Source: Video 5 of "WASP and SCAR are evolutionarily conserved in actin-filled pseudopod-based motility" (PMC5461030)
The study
The authors ask whether two activators of branched actin assembly, WASP and SCAR/WAVE, go together with one mode of cell crawling across eukaryotes. They work with human neutrophil-like HL-60 cells and with zoospores of the chytrid fungus Batrachochytrium dendrobatidis (Bd), which infects amphibians.

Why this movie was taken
It is part of the live observation of Bd zoospores, the small (about 3-5 µm), motile stage released from the zoosporangium. Zoospores lack a cell wall and swim with a flagellum. The cells (strain JEL423 in the methods) carry no fluorescent marker and no drug treatment is mentioned for this movie. It is a single grey-scale panel of transmitted light, apparently differential interference contrast, so brightness shows relief and not a particular molecule. How the cells were held for this movie (concanavalin A-coated glass or between two glass surfaces) is not stated. The printed clock runs from 0 to 20 s over 101 frames, about 0.2 s per frame. Scale bar 5 µm.

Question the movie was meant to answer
What do the flagellum and the cell body of a zoospore do over this period, and how fast does any change happen?

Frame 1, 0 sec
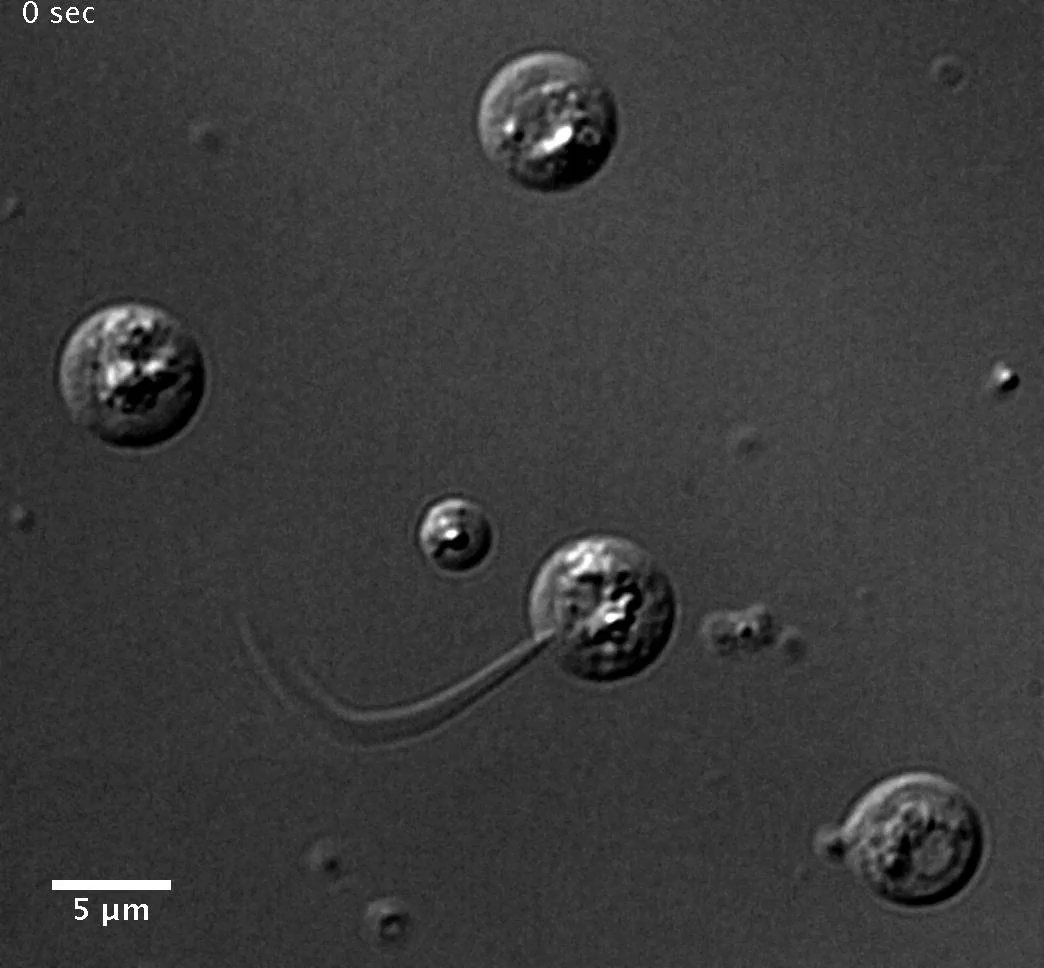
The cell to follow is a chytrid zoospore, a wall-less dispersal cell that swims with a single posterior flagellum. From other work, a basal body anchors that flagellum, and dynein motors slide its microtubule doublets to bend it and push the cell body ahead. The body also holds a nucleus, packed ribosomes, mitochondria and lipid stores. Without a wall, the cortex can deform and, in some zoospores, make actin-rich protrusions for crawling. Swimming ends at encystment, when chytrids give up the flagellum and build a chitin wall. The movie asks what flagellum and body do over 20 s, and how quickly.

At the start, this zoospore is rounded, about 6 µm across, with no pseudopod, so it shows no sign of crawling. Its flagellum is fully outside, about 16 µm along its arc, and enters the body at one side. It holds one open curve sharp enough to suggest that it is beating slowly or not at all, though one frame cannot settle this; the faint tip probably leaves focus. The coarse relief inside is probably lipid and other organelles, unidentifiable without a marker. Three similar-sized neighbours show no flagellum; they may have lost or retracted theirs, or hold it out of focus. One bears a small knob of unknown nature.

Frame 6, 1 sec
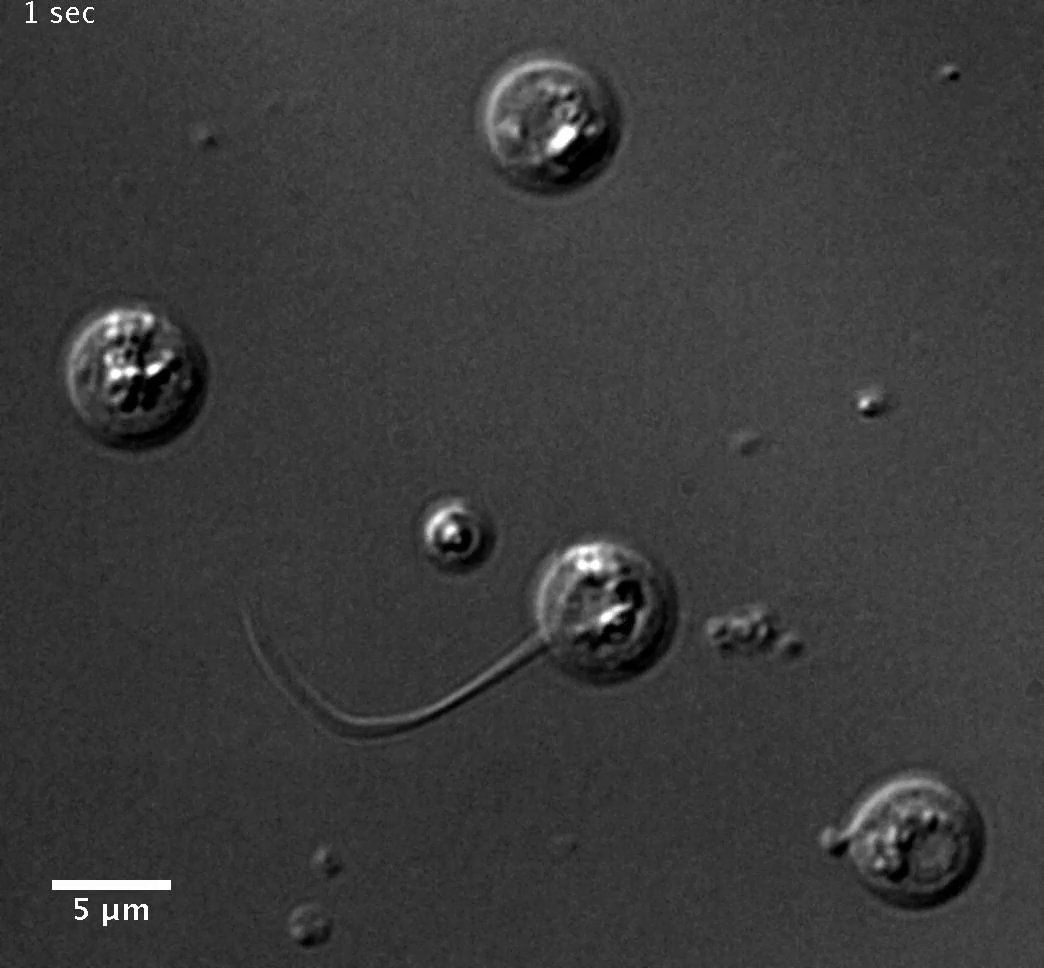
The flagellum is not beating: through this second it keeps the same single curve, its length outside the body and its point of entry. Beating flagella usually cycle many times per second, so a working one should blur or take different shapes here. This supports the earlier suspicion. The dynein motors are probably not producing coordinated sliding, although a flagellum stuck to the glass could also be held still. Retraction has not visibly begun, since neither the base nor the tip has shifted measurably.

The cell body stays round and in place, without a pseudopod. Loose particles drift past by about 3-6 µm in the same direction while the zoospore and its neighbours stay put, so the fluid is moving and the cells are probably attached or confined. The internal relief changes in all the cells together, which fits a focus shift better than organelle rearrangement. The neighbour's knob persists.

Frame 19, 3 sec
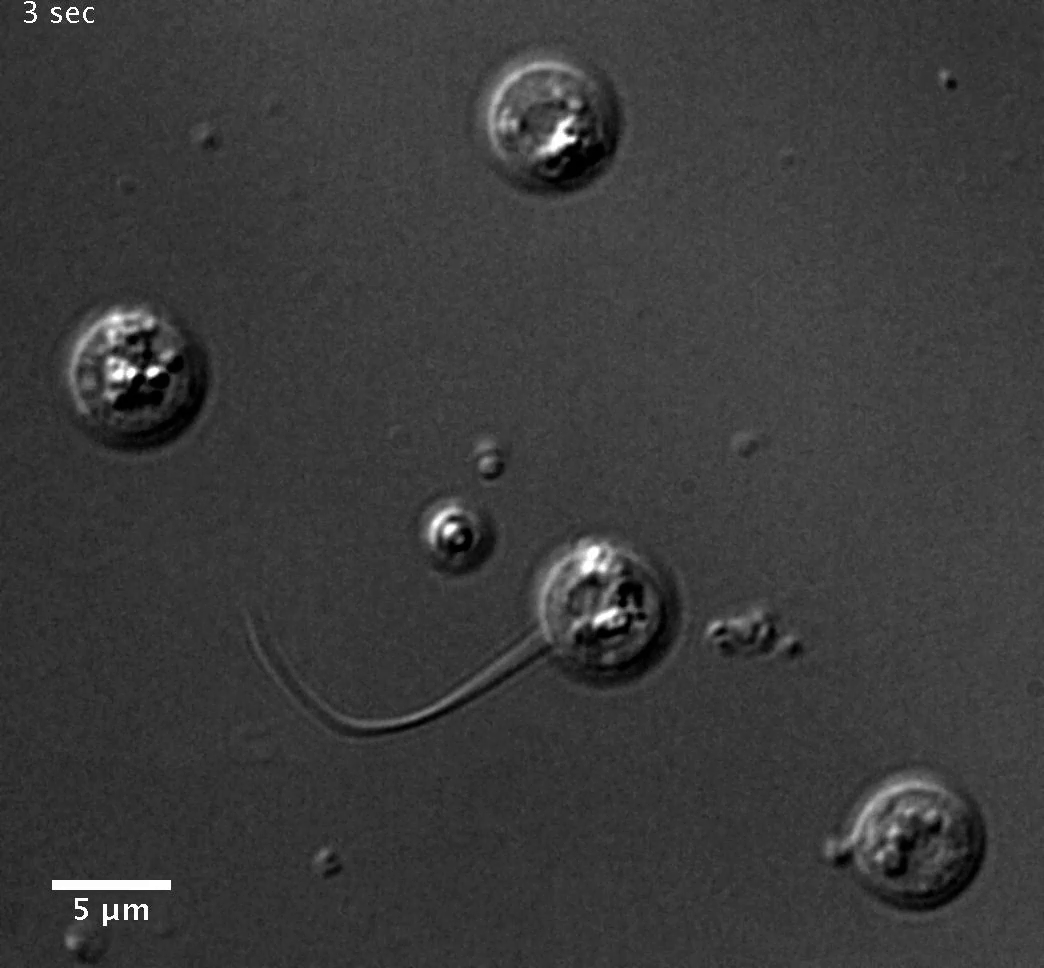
The zoospore keeps its flagellum extended and idle for another two and a half seconds, and neither retraction nor encystment has visibly begun. The flagellum holds the same curve, entry point and external length to within focus blur. A drifting particle crosses about 16 µm in this interval, so fluid is moving at roughly 6 µm/s nearby, yet the flagellum does not sway. That favours a flagellum held against a surface, or an axoneme locked by inactive dynein crosslinks; slower flow close to the glass could also explain it. The images cannot separate these.

The cell body remains round, stationary and without a pseudopod, so its cortex shows no sign of crawling. Its internal relief shifts back and forth rather than progressing in one direction, and the flagellar base looks broader at the end, which fits focus wobble, perhaps with some organelle jostling. The neighbours stay round and still, and the small knob remains on one of them.

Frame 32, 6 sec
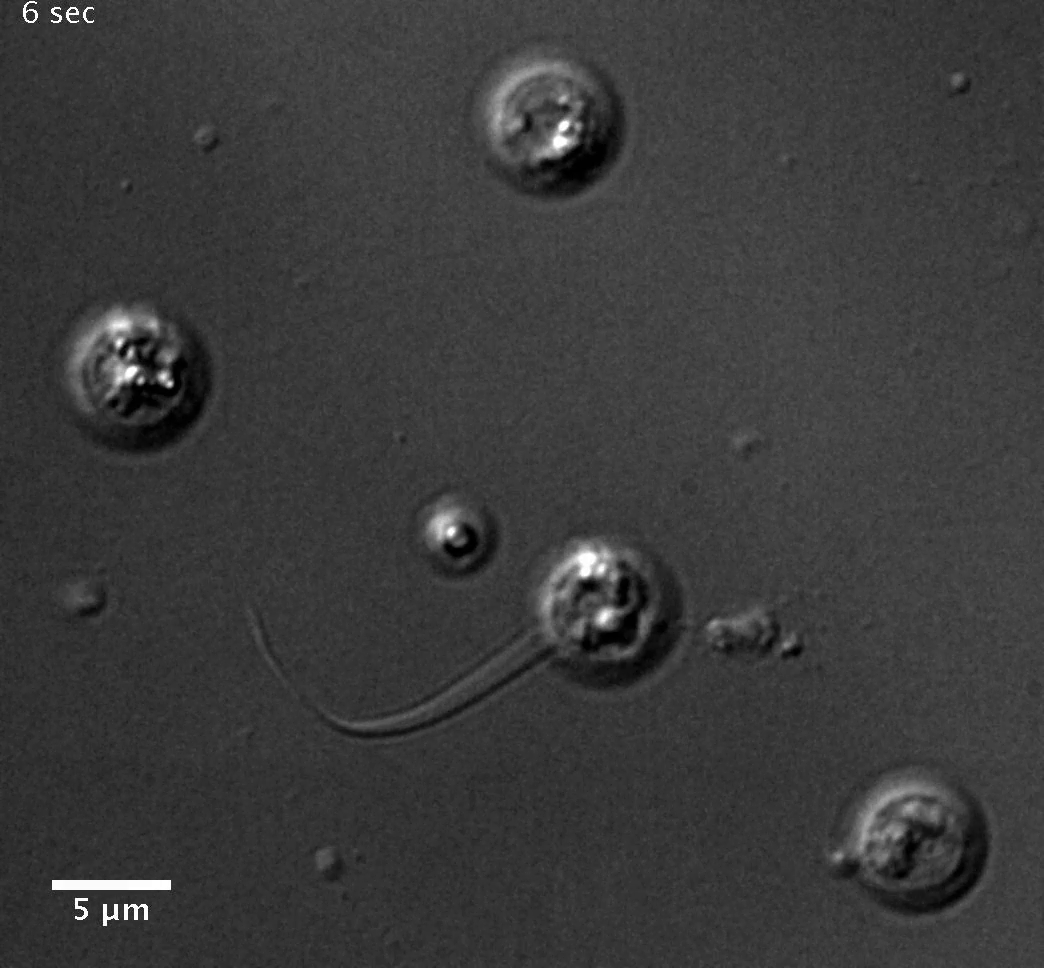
The zoospore still holds its flagellum out and motionless, so six seconds pass with neither beating nor measurable retraction: the curve, entry point and external length are unchanged within focus blur. Fluid carried a particle about 17 µm in under 3 s, passing within roughly 2 µm of the flagellar tip in projection, yet the tip did not sway. Adhesion or a stiff, inactive axoneme remain possible, and the particle may have passed at another height.

As focus shifts, the distal flagellum sharpens while its base blurs and broadens, suggesting that the flagellum slopes through the fluid rather than lying flat on the glass. Only part of it may therefore be attached. The broader base need not mean that the flagellum is swelling or being drawn in.

The body remains round, in place and without a pseudopod. Its internal relief has changed, but so has that of its neighbours, so focus is the likelier cause, although organelle movement cannot be excluded.

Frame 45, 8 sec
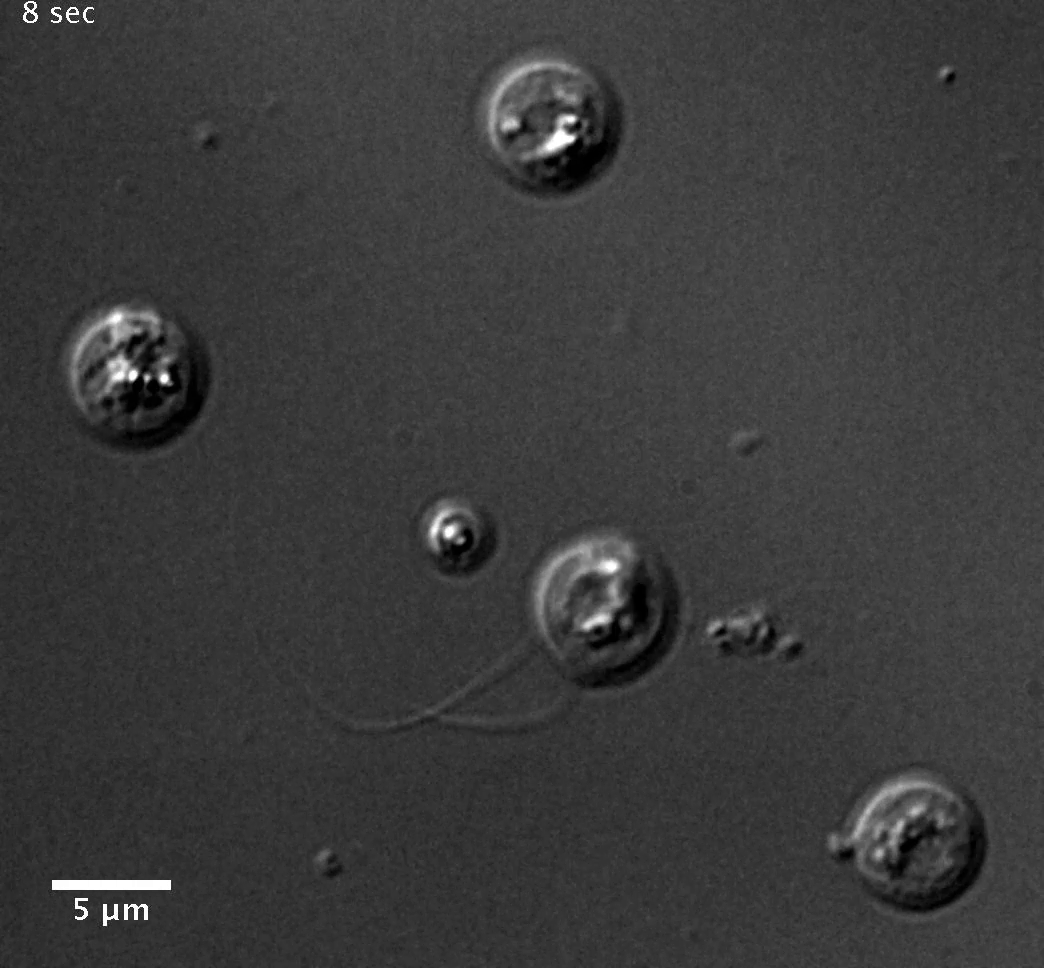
The zoospore's flagellum abruptly changes state after more than eight still seconds, probably starting to retract. It keeps its old curve until a fraction of a second before this moment. Now two faint strands share its distal part: one follows the old path to the body, while the other bows to a new site about 2.5 µm farther along the body's edge. Each has little more than a third of the earlier contrast, so they are probably one flagellum caught in two positions within one exposure, although a loop is possible. The shared distal part should then look stronger than either strand, but it is no stronger, and the visible distal end falls short of its old reach. Withdrawal may therefore already be under way, unless blur or movement out of focus dims it.

At the same time, the body's internal relief rearranges much more than in the neighbours, so focus alone is a poor explanation. The body or its contents may be turning and carrying the flagellar base around. In another chytrid, Spizellomyces, flagella are retracted by a lash-around movement (PMC7213984); a renewed beat is the main alternative here. The outline stays round and in place, without a pseudopod. Permanent adhesion or axonemal locking of the whole flagellum is now unlikely.

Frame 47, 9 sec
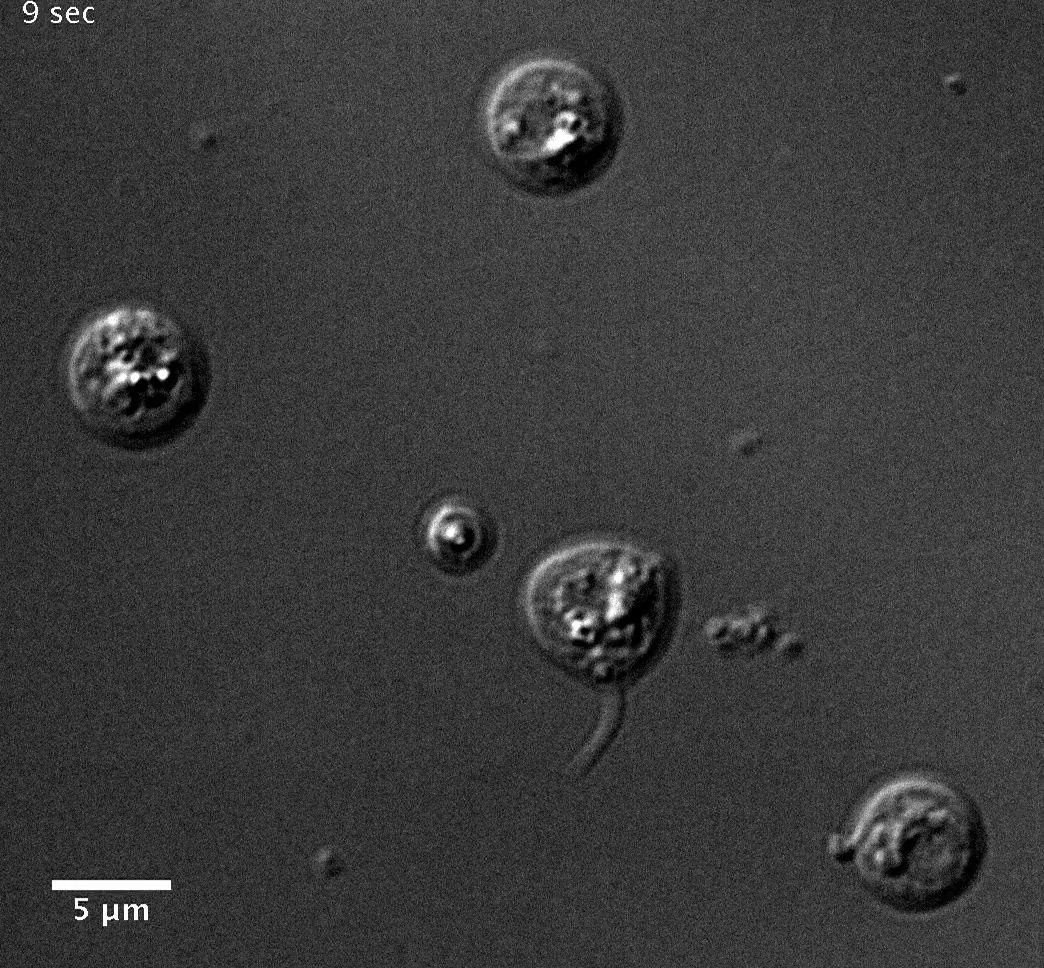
The zoospore is rapidly drawing its flagellum in. About 12 µm remained traceable at the previous moment; roughly 0.2 s later about 5 µm is left outside, and after another 0.2 s about 4 µm. Withdrawal is therefore fastest at first, near 35 µm/s if the tip was not hidden, and then slows. This speed is much too fast for tubulin-by-tubulin disassembly from the tip, so the axoneme probably enters largely intact. No detached piece is visible, which argues against shedding.

The remaining stub is no thicker than the flagellum looked before at a similar focus, so nothing shows slack membrane, cytoplasm or a folded axoneme gathering around it. The body becomes teardrop-shaped, tapering to the flagellar base, with a blunt corner on the far side. An incoming axoneme may be straining the wall-less cortex, though actomyosin contraction could contribute. The base now lies more than 60 degrees around the body from its old entry point, supporting rotation. Renewed beating alone no longer explains the change. The neighbours keep their outlines.

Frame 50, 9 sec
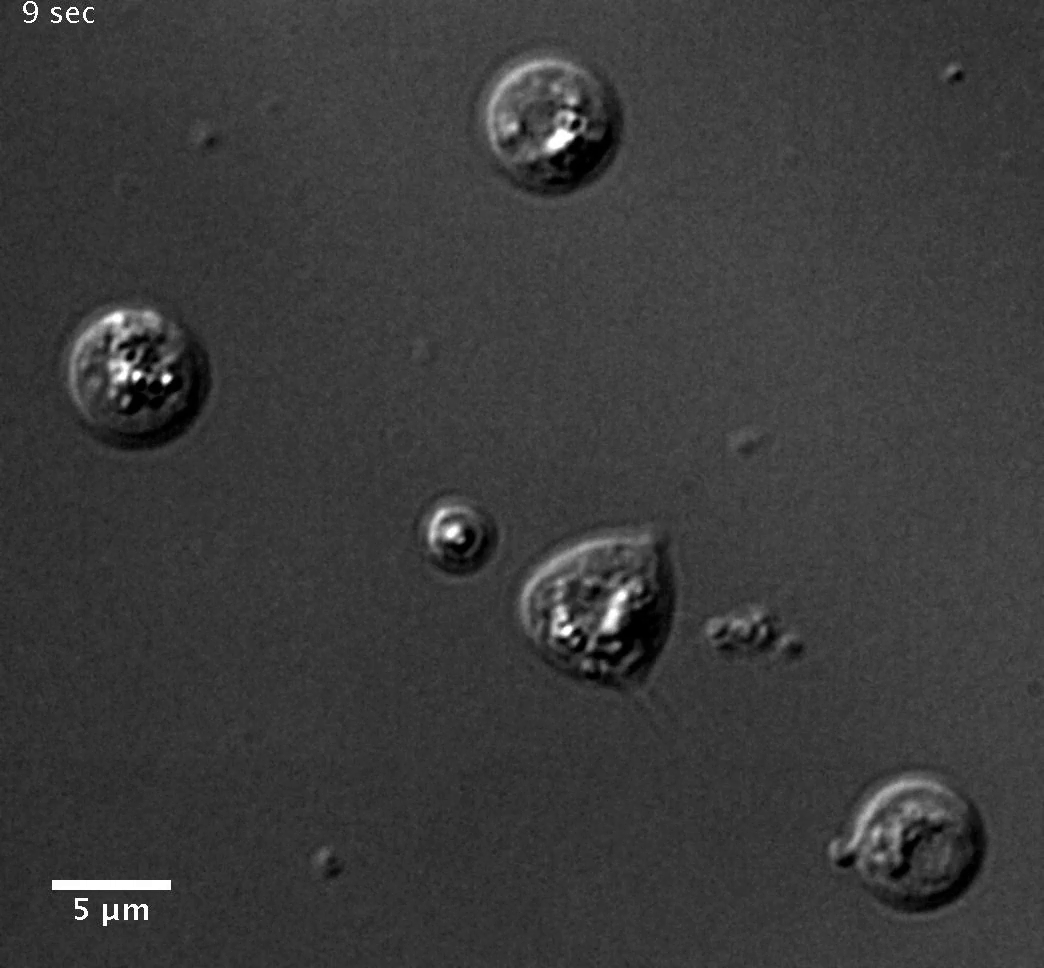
The zoospore has drawn in most of its remaining flagellum, now more slowly: about 4 µm outside shrinks to roughly 2.5 µm of faint, thin filament in 0.6 s, or 2-3 µm/s, though the stub is also leaving focus as its edges separate and fade, so its tip may be hidden. The last part may meet more resistance as the axoneme packs into a body about 6-7 µm wide. The stub steadily swings through a large angle toward one flank, so the flagellum is still turning as it enters; the organelles shift less, so the cell's contents need not be rotating as one.

The blunt corner sharpens into a granule-poor point, and the flank between it and the flagellar base flattens. A stiff incoming axoneme bent beneath the wall-less cortex would tent it this way, although no axoneme can be seen inside. An actin protrusion is less likely, given how closely this shape change accompanies withdrawal.

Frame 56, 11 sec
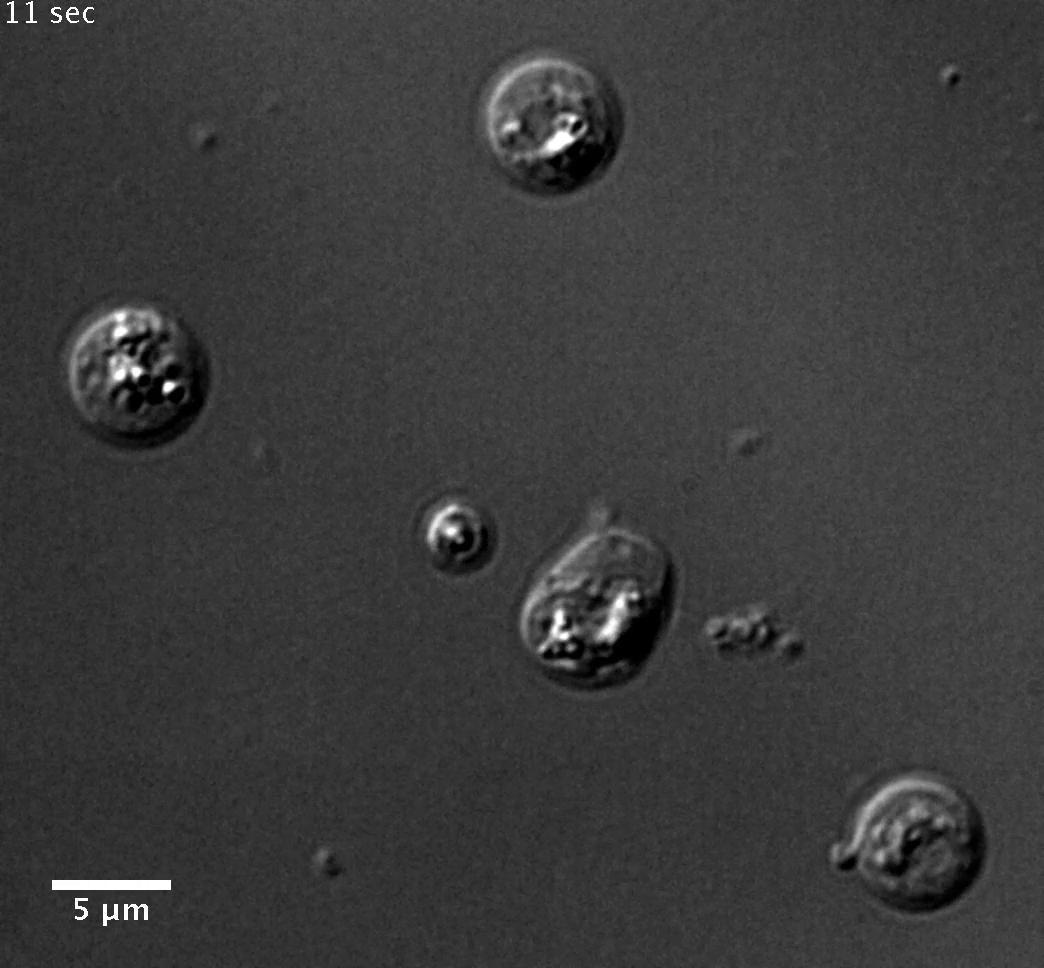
The zoospore finishes taking in its flagellum: the last 2-2.5 µm shortens and disappears over about 0.6-0.8 s, and no shed piece is visible. From the first shift of position, the whole withdrawal took roughly 2 s, although a tip out of focus could hide a short remnant.

As the stub swings and vanishes, the cortical point travels about 2 µm around the body in the same rotational sense. A fixed actin protrusion would not obviously do this, whereas an internal axoneme still turning beneath the cortex would. The flank between the point and the old stub rounds out, but the opposite flank is drawn nearly straight, so the strain has shifted around the cell rather than ended. In another chytrid, Rhizoclosmatium, the retracted axoneme lies coiled inside the body (PMC12659703); none can be identified here.

The point leaves a faint knob about 1 µm tall, perhaps a bleb or cortex pushed out by the axoneme. It resembles the neighbour's knob, which may hint at an earlier retraction there. Beneath it, granule-poor cytoplasm widens while granules crowd the opposite half, suggesting displaced contents.

